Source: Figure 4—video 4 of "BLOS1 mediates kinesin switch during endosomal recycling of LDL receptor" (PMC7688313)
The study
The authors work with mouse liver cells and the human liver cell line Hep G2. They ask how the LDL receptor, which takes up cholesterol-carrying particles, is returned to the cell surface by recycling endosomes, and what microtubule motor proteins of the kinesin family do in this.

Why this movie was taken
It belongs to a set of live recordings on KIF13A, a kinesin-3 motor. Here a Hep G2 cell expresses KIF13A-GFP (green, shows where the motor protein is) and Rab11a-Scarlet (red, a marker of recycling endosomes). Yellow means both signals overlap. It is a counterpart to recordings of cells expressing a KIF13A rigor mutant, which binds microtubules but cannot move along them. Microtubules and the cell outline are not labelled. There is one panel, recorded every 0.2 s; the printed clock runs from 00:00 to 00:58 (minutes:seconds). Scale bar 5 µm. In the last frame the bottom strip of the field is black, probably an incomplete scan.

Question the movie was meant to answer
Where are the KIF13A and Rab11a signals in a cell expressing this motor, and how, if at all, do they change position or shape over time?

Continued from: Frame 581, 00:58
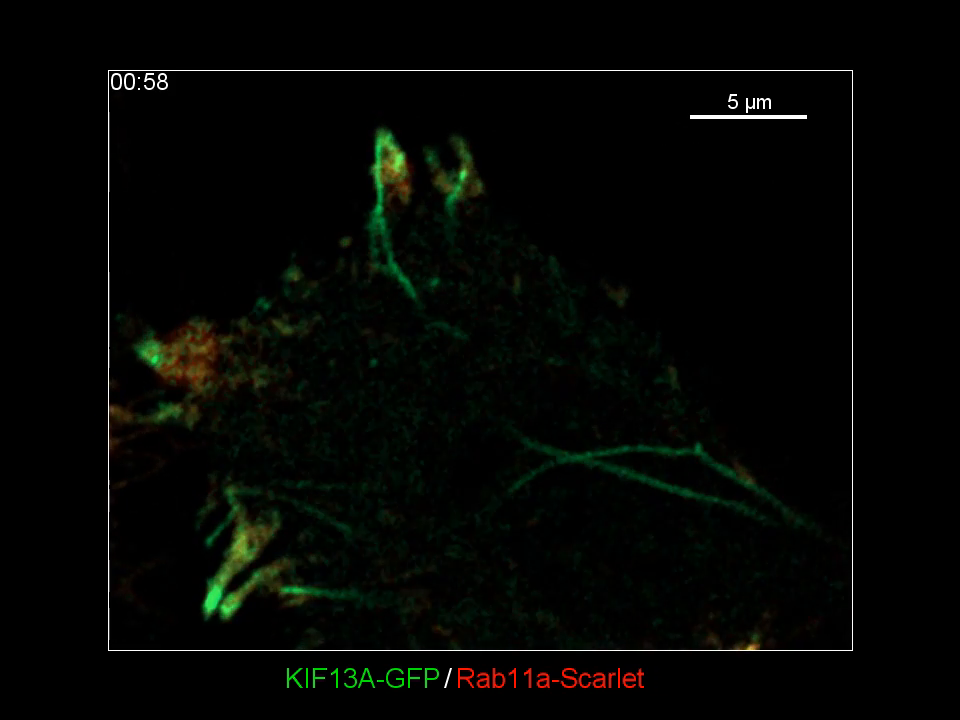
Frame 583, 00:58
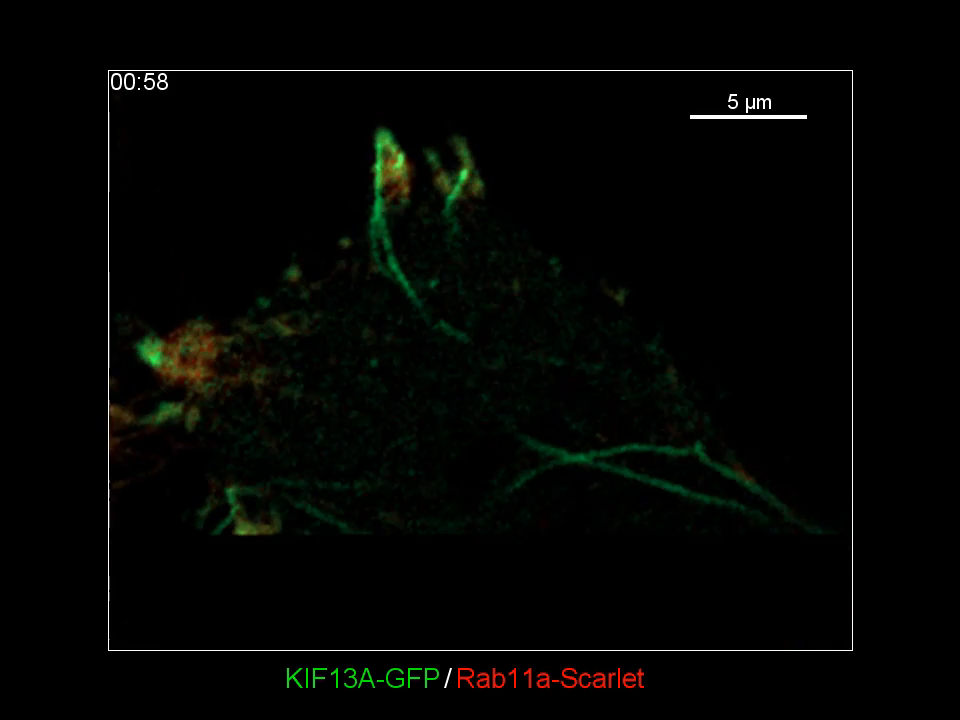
The system barely changes over this fraction of a second. The anchored accumulations that can still be seen keep their KIF13A-rich tips, and the mid-cell filaments hold their crossing and spur. The lower accumulation and the rod beside it are lost to the incomplete scan, so their disappearance says nothing about the motor or membrane.

Below the uppermost accumulation, a little more KIF13A signal appears between the main filament's inner end and the faint segment in line with it. The signal in this gap fluctuated as much over the preceding seconds, so the change does not show growth or motor binding. The two pieces may be one filament passing slightly out of focus between them. This cautions against reading brief gaps as breaks, but the larger withdrawals and the carrier runs progressed over many frames and are not explained this way.

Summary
Recycling endosomes return receptors to the plasma membrane, and KIF13A is known from other cells to pull their Rab11-positive membrane outward along microtubules. In this cell, dense accumulations rich in KIF13A and Rab11a, several probably at the cell margin, stay anchored from 00:00 to 00:58, with KIF13A most concentrated at their tips.

Between them, short Rab11a tubules, most also carrying KIF13A, run for several micrometres at about 0.7-1.5 µm/s, in both directions. One runs inward from the large mass by 00:08; another beside the lower filaments turns around at 00:16; one crosses nearly 6 µm toward the opposite margin at 00:16–00:21; and one slides along a KIF13A-lined rod into the lower network at 00:39–00:42. KIF13A also lines long filaments with little Rab11a, either Rab11a-poor tubules or motor-coated microtubules. Their ends extend and withdraw independently: one mid-cell end withdraws, partly re-extends by 00:08 and shortens again until 00:15. The rod beside the lower network touches a double-positive tubule by 00:50 and withdraws by 00:56. Both signals dim over the minute, Rab11a more, probably from bleaching.

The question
The movie answers it largely. KIF13A and Rab11a share the large accumulations and many mobile tubules, KIF13A dominates the tips, and it lines filaments nearly free of Rab11a (00:00, 00:15). Accumulations hold position, while tubules travel and filament ends remodel (compare 00:00, 00:30 and 00:52).

Directed movement of membranes carrying both labels is visible. It does not prove that KIF13A drives each run, because runs go both ways and some membranes carry little KIF13A. Net outward flow is not established, and tracks and margin are inferred. In the companion rigor recording, Rab11a membrane keeps nearly the same pattern over tens of seconds, which fits a need for motor walking, although that is one cell recorded differently.

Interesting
First, what are the KIF13A-lined filaments? In HeLa cells, expressed KIF13A marks long endosomal tubules (PMC6280653), and the mid-cell end brightens as it withdraws and dims as it re-extends (00:03–00:08), as an elastic tubule might. Yet Rab11a carriers run along such filaments (00:06–00:10, 00:39–00:42), as on microtubules. I lean moderately toward tubules lying on microtubules. Labelling tubulin and a general membrane marker would decide.

Second, one Rab11a carrier reverses within a second or so at 00:16 and goes back along its route. Opposing motors on one membrane, a switch of track, or an obstacle could cause this. The reversal is clear, its cause is not. Inhibiting dynein or marking plus ends with an EB protein would test it.

Third, KIF13A caps the outward end of the large Rab11a mass throughout, and a second KIF13A spot forms in the uppermost accumulation from about 00:49, after a strand has crept along its flank. Motors may crowd at plus ends and segregate from most Rab11a membrane. The enrichment is fairly certain, since it shows before most of the bleaching. Photobleaching recovery would show whether these motors turn over.

